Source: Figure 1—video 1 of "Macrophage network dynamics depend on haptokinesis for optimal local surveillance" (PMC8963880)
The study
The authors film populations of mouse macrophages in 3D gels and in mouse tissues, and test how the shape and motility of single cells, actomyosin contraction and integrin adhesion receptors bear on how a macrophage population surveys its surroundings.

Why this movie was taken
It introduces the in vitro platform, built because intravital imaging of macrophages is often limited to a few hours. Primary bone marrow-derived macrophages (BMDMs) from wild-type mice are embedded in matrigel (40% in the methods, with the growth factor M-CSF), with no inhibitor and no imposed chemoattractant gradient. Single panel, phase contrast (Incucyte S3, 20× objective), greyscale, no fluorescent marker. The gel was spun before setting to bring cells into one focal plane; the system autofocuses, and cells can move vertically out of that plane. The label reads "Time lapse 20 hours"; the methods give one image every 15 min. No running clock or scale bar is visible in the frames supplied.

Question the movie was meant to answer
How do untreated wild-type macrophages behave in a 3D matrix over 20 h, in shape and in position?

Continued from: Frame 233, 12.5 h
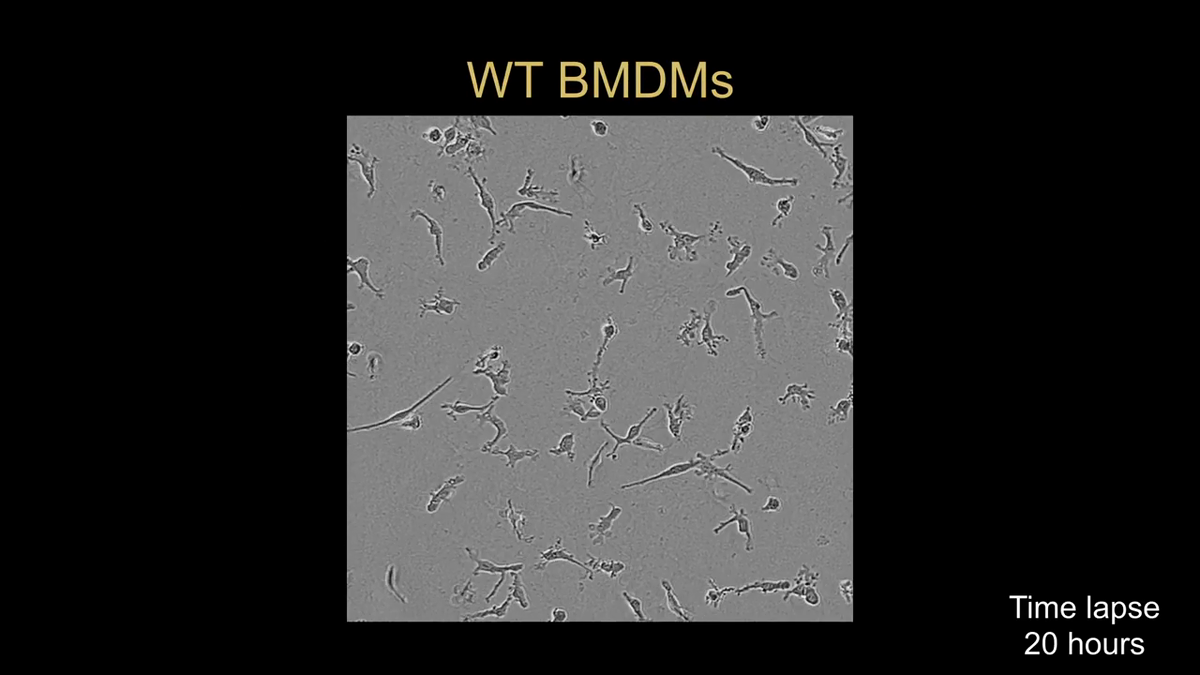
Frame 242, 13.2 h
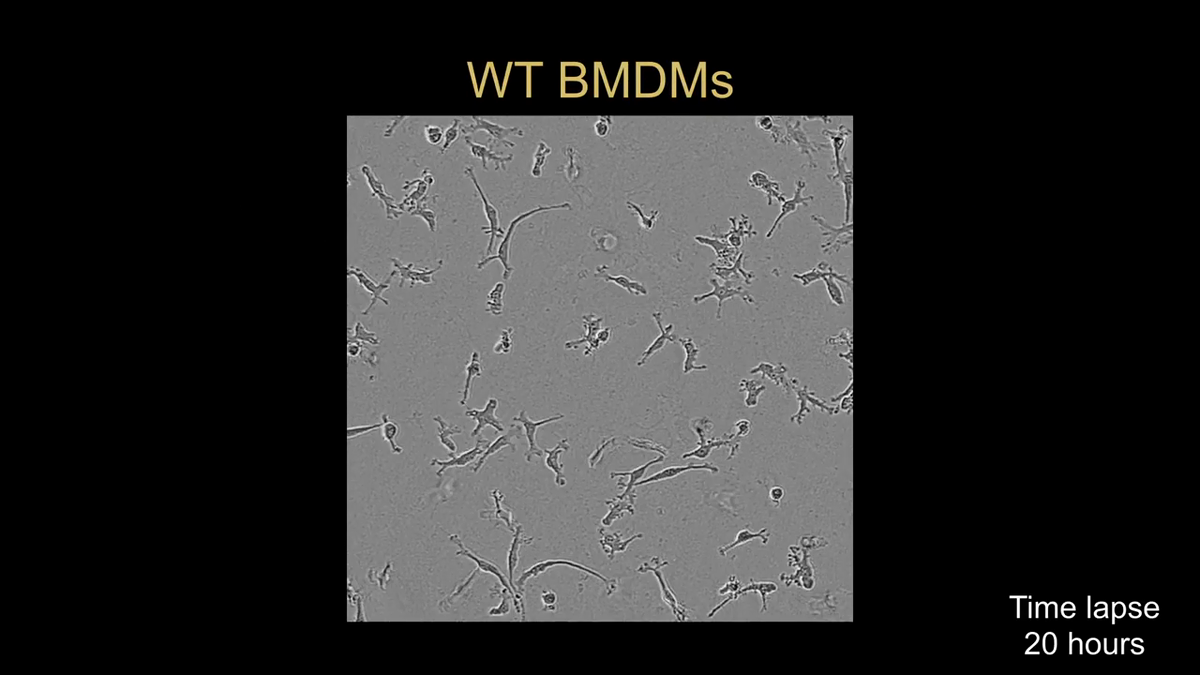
The macrophages let go of long-held extensions gradually here. The left-edge spindle reels in its free tip in steps, ending as a thin tail beside a short, armed body by 13.2 h, though a neighbour overlaps it. The long spindle near the upper right shortens by 12.7 h and is compact and knobbly by 13.0 h. Progressive adhesion loss under myosin tension would fit, unlike the abrupt releases seen earlier.

Reach can also be rebuilt: an arched cell near the upper left pulls in its arm by 13.0 h, then re-extends it to nearly the same place by 13.2 h, perhaps along matrix it had already altered. Its spindle neighbour barely moves.

The long process touching the round cell detaches from the group below by 12.7 h, then gathers into a many-armed body against it. A neighbour probably owned it, though the round cell respreading is possible; the round outline persists, so engulfment is not shown.

New clusters form on the right, and elongated cells converge near the bottom.

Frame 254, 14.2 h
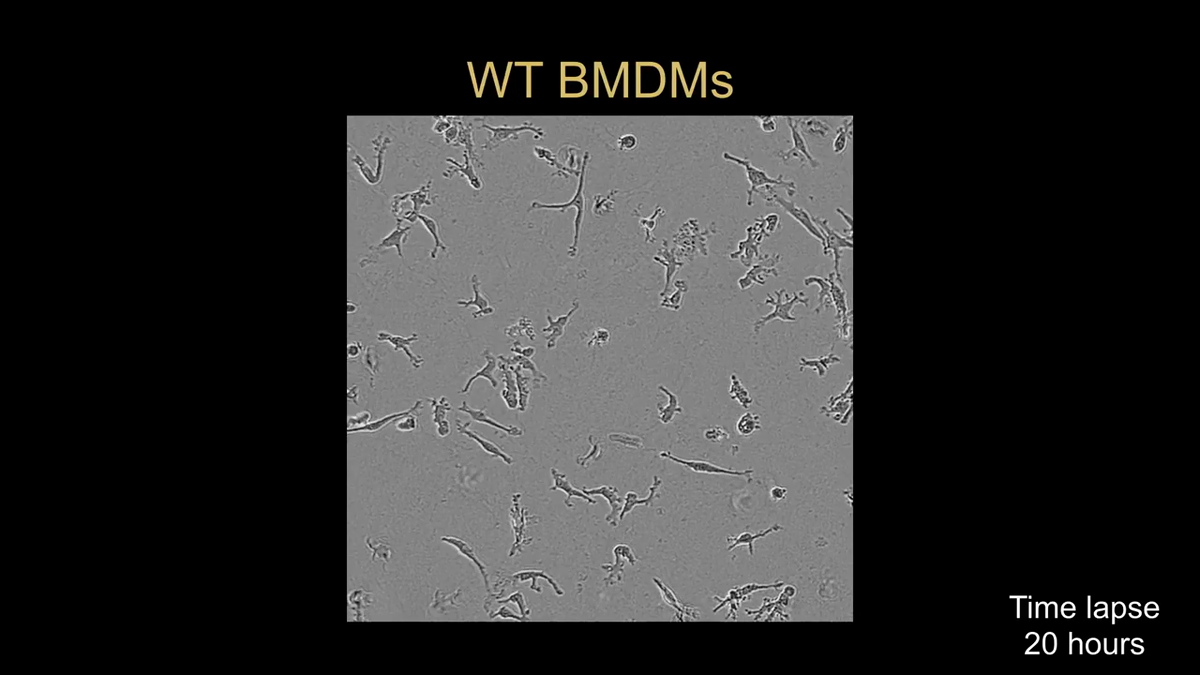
The macrophages complete a clear step here: near the right edge a long spindle keeps its upper end until 13.8 h while its lower end is drawn in by 14.0 h, and a many-armed cell stands at that upper end by 14.2 h, probably the same one. Rear release under myosin tension, then renewed protrusion, would explain it. Near the top, a compact cell builds three long arms between 13.8 and 14.2 h, widening its reach around a body that shifts little.

The much-touched round cell stands alone by 13.7 h, spiky and intact, after its neighbour stretches away at 13.5 h. That supports the neighbour as owner of the process and argues against engulfment.

In the upper-right cluster, a round body is gone by 13.7 h, while a granular patch beside it persists and spreads. It could be a fragmenting cell or a heavily ruffled macrophage; neighbours touch it, but uptake is not shown.

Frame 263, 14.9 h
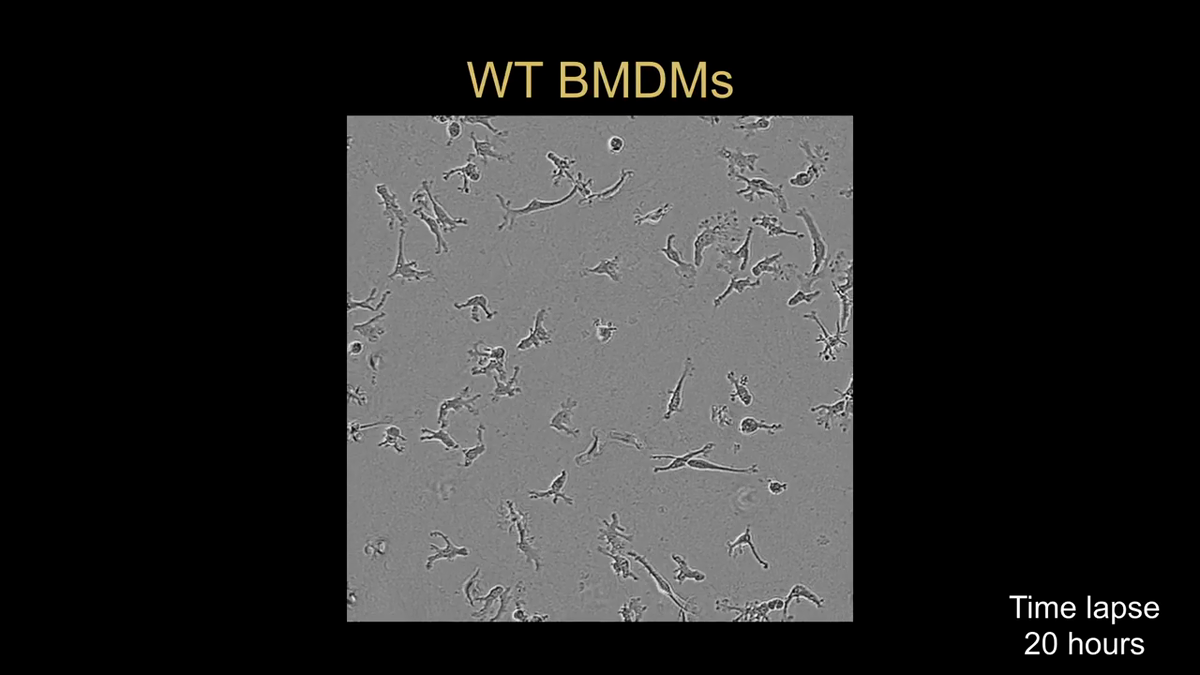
The macrophages choose between competing arms here. The three-armed cell near the top keeps its span until 14.6 h, draws in its lower arm at 14.7 h and is a two-ended spindle by 14.9 h, its body shifted toward the arm it kept. Loss of adhesion on one arm probably let myosin pull it in while the others held.

Anchorage and movement coexist in one contact: the central spindle barely changes while a branched neighbour, apparently from the row of three that broke up by 14.4 h, elongates across it by 14.7 h. Crossing cells evidently need not make each other let go.

The granular patch in the upper-right cluster looks flat and armed at 14.7 h, then curved with a frilled margin by 14.9 h. That favours a ruffled macrophage over a fragmenting cell, though a neighbour lying over debris could look similar. Beside it, the compact cells disperse into separate arms.

Lower right, a spiky round cell grows a single thick arm from 14.7 h, breaking symmetry without moving its body.

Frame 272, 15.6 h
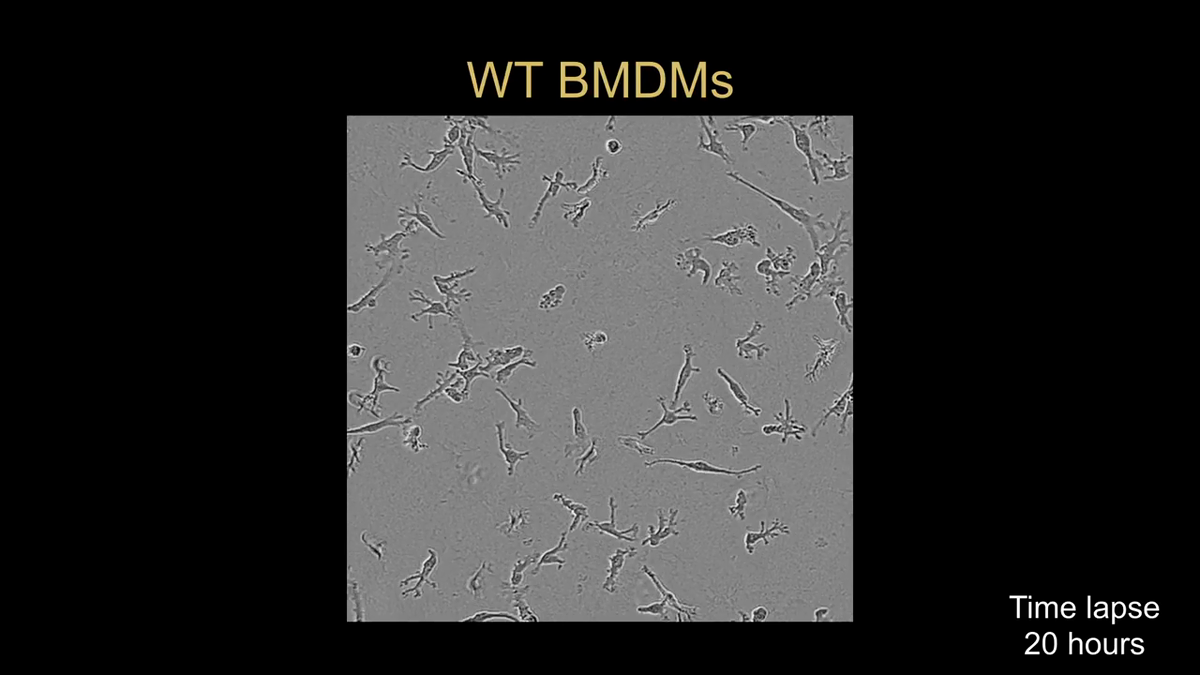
The macrophages convert held protrusions into steps. The lower-right cell that grew a single arm moves its body into it by 15.6 h, ending star-shaped with a small knob trailing, so breaking symmetry did lead to travel. Near the upper right, a very long spindle keeps its upper end fixed while its body advances along its broad arm toward the edge cluster between 15.4 and 15.6 h. Front adhesions probably anchor actomyosin pulling on the body before the rear lets go.

The crossing pair separates: the branched cell shortens by 15.1 h, bridges to the spindle above by 15.4 h and stands beside it as a star by 15.6 h. The central spindle barely moves, so contact neither dislodged it nor detained its neighbour.

The granular patch narrows between neighbours by 15.4 h, leaving one compact, knobbly elongated cell by 15.6 h. Retraction of a ruffled macrophage or gathering of debris could explain this; uptake remains unproven. A round cell near the top, apparently club-shaped or armed until about 11.5 h, has now stayed round for hours, so macrophages here can round up without dividing.

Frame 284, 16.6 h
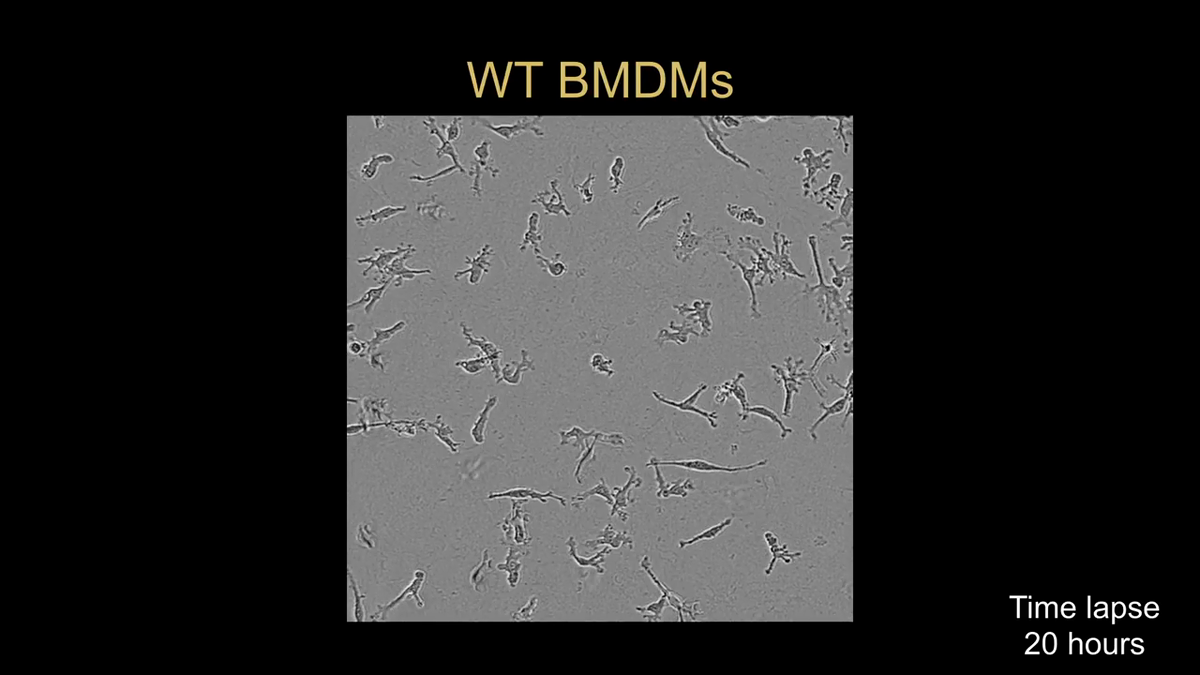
The macrophages complete two slow grip cycles here. The very long spindle near the upper right shifts its upper end by only about a fifth of its length up to 16.3 h, bending as its body reaches the edge cluster, then draws that tail in by about half its length by 16.6 h. The cell therefore ends up where its front had anchored, as expected if rear adhesions fail late under myosin tension. The spindle that stood above the star-shaped cell is gone by 16.6 h, with a many-armed cell near its former upper end, probably the same one contracted. The horizontal spindle below centre still holds both ends, even with a neighbour at its tip.

The round cell near the top sprouts a process by 16.0 h and becomes a short, polarised cell that shifts slightly, so its hours of roundness were reversible and did not mean death.

The granular patch spreads flat away from its neighbours by 16.1 h and later narrows, further favouring a ruffled macrophage over debris. The upper-left cluster disperses.

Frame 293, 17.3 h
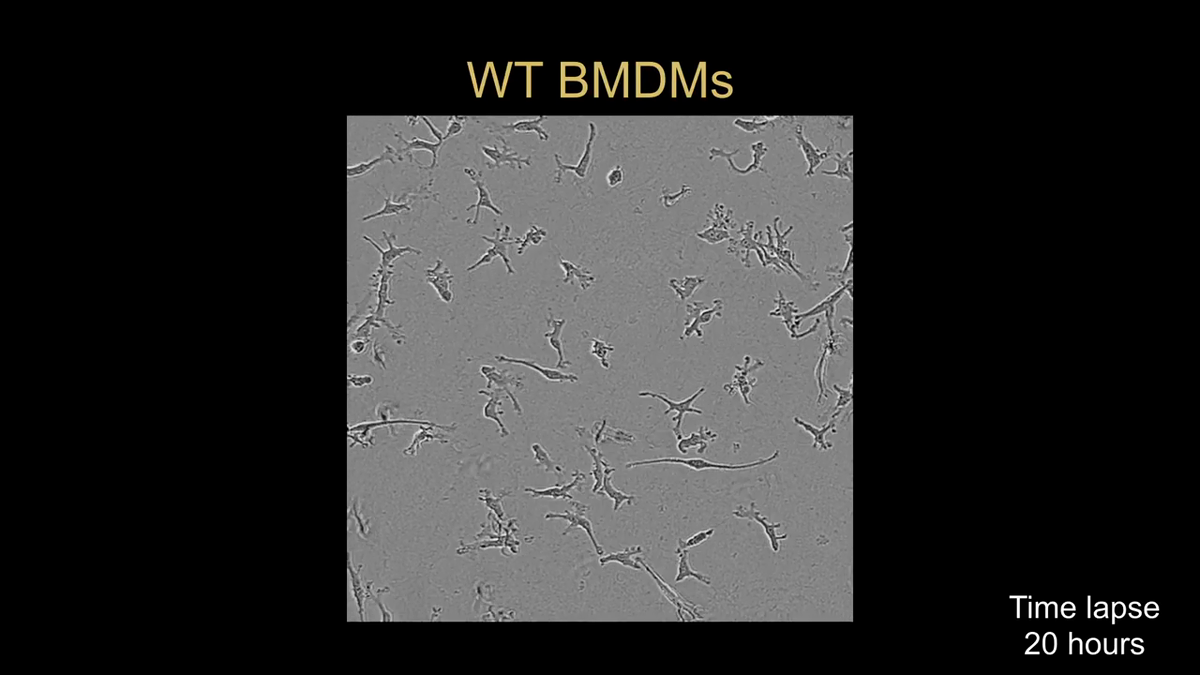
The macrophages widen their reach here more than they travel. The horizontal spindle below centre pushes out its left end by 17.1 h and its right end by 17.3 h, gaining about a quarter in length while its body stays put. New adhesions probably form beyond both old anchors, balancing the pull. The three-armed cell above it likewise adds an arm in place.

Other extensions are brief: one of the two touching cells right of centre stretches into a spindle by 16.8 h and is short and many-armed by 17.3 h. Near the top, a small star opens into a broad three-armed cell by 17.1 h, then a bent, two-ended one shifted slightly, as if one arm lost the competition. The long spindle at the right edge has lost its remaining tail by 16.8 h, completing its step.

The granular material now lies beside a smoother, spindle-like body by 17.1 h, so my preference for a single ruffled macrophage weakens: it could be two cells, or a macrophage touching debris.

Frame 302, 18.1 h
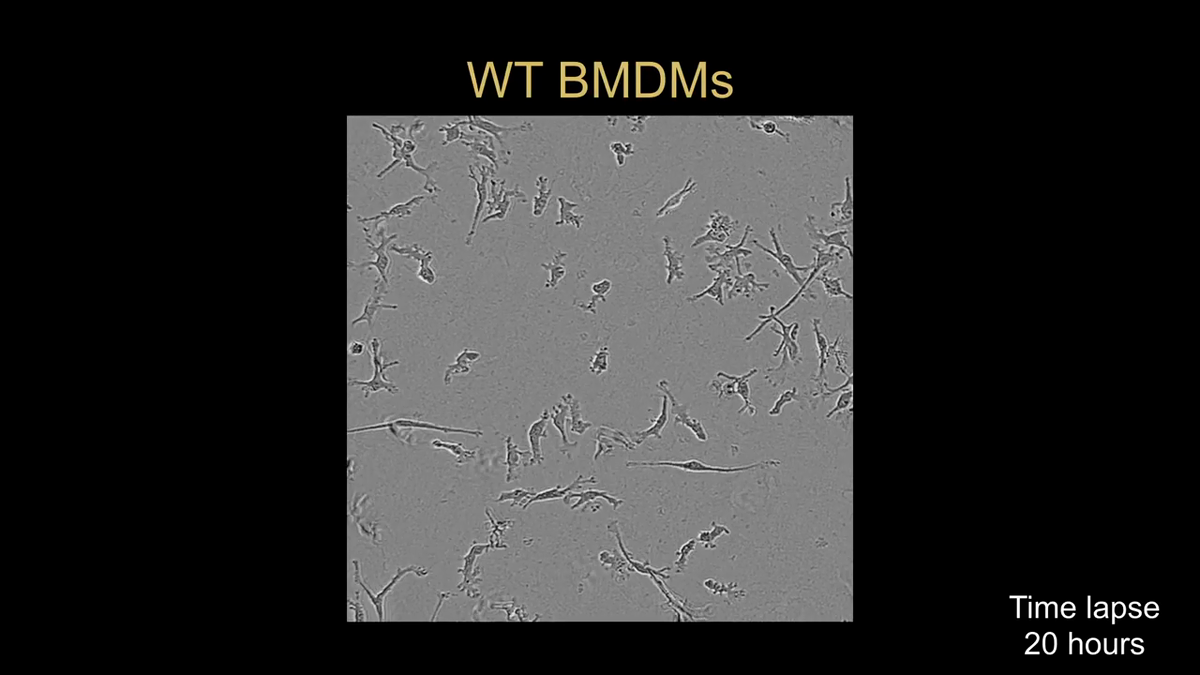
The macrophages gain and lose reach on separate schedules. The left-edge spindle pushes its free tip further into the field, along a flatter heading than its long arm took at 11.7 h, so it is probing new ground. The horizontal spindle below centre keeps both ends and its body in place; its right tip is now finely branched, as expected if actin is rebuilding the grip there. The arms gained by the cell above it prove brief: its broad span has collapsed by 17.6 h, probably as adhesions gave way to myosin pull.

In the right-hand cluster, a cell stretches into a long spindle by 17.8 h, then slims and lies across a many-armed neighbour by 18.1 h. Its lower tip barely moves, so this is again elongation around a held end. An end-to-end chain also re-forms below centre and lasts about half an hour.

The granular patch stays put while the smoother body beside it changes arms. That favours a macrophage touching a separate cell or debris, without showing uptake.

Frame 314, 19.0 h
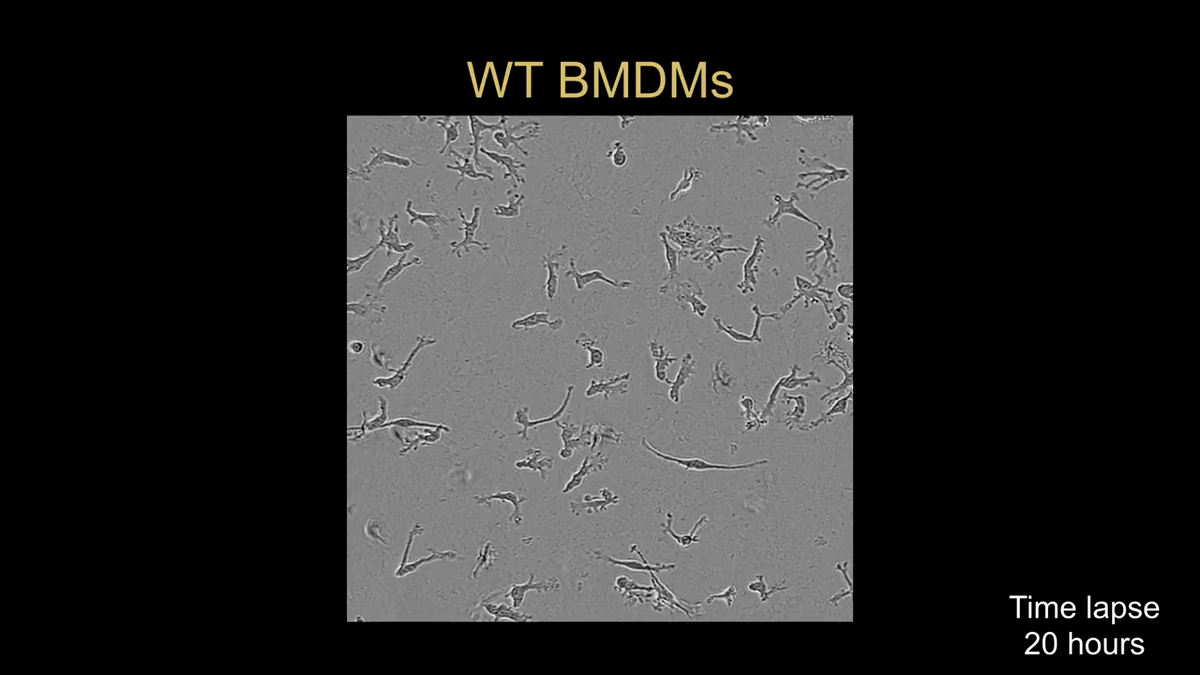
The macrophages give up several long-held grips here, and one rebuilds its reach. In the right-hand cluster, the long spindle keeps its lower tip nearly fixed until 18.4 h, draws it in by 18.5 h and is no longer a long spindle by 18.9 h. The end it had elongated around therefore let go, probably as adhesions failed under myosin tension. The horizontal spindle below centre draws in its left end by 18.4 h, losing about a quarter of the cell's length, then re-extends more than half of that by 19.0 h while its body barely moves, so it probes repeatedly from one place. The left-edge spindle draws its free tip back after 18.7 h.

Near the upper centre, two spindles lengthen until their tips meet at 18.5 h, then part by 18.9 h, another passing contact.

The granular patch shifts about a body width by 18.5 h and spreads by 19.0 h. That weakens my reading of it as stationary: it could be a ruffled cell, or debris dragged by touching macrophages.

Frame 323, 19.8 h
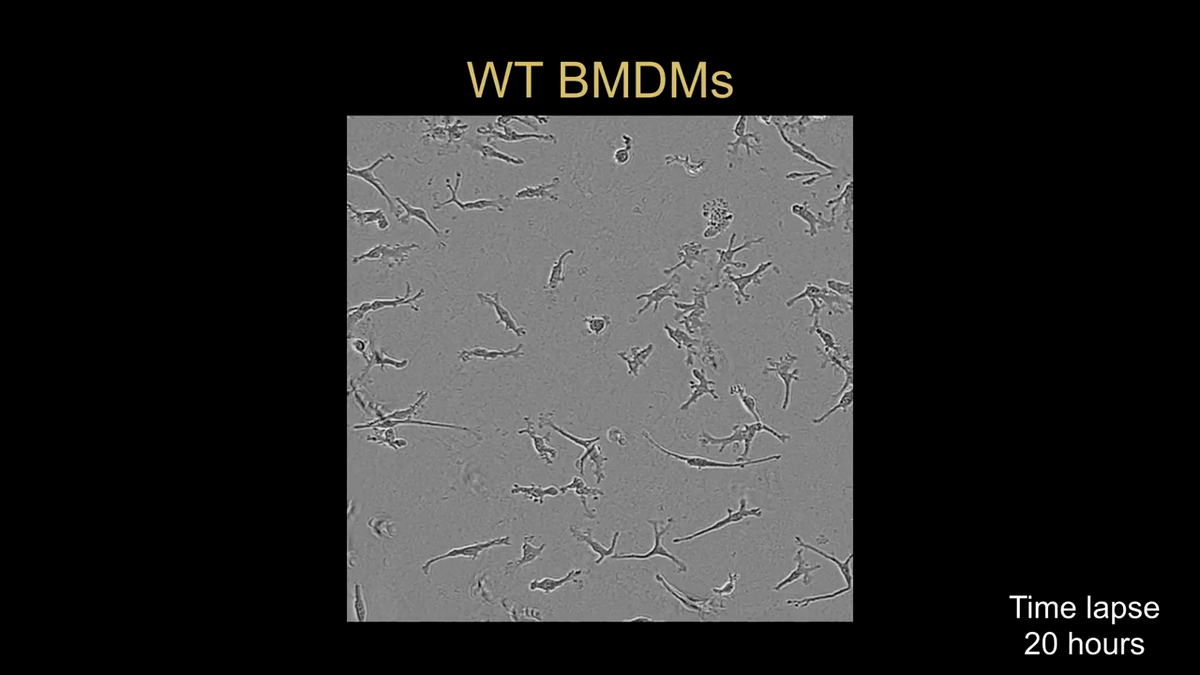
The macrophages end the recording still probing, with shape and grip turning over but no shared direction or lasting aggregate. Below centre, a bent, two-armed cell starts to straighten by 19.3 h, then advances both ends by about a third of its length by 19.8 h, so front grip and rear release are probably overlapping rather than separated. The horizontal spindle above it keeps its left end and body fixed and extends its right tip modestly, while the left-edge spindle shortens slightly, then re-extends its free tip by 19.8 h. Both keep sampling from one base.

The granular patch separates from its neighbours by 19.5 h and is a compact, armless, knobbly mass by 19.8 h. A fragmenting cell or debris would look like this, but so did the granular mass near 12 h, just before armed shapes appeared at its place, so a living ruffled macrophage is not excluded. Neighbours have touched it and left without visible uptake.

Near the centre, a small compact cell is a smooth sphere again by 19.8 h. It is apparently the much-touched round cell, which has switched between round and short-armed many times near this spot, so reversible rounding is likelier than mitosis.

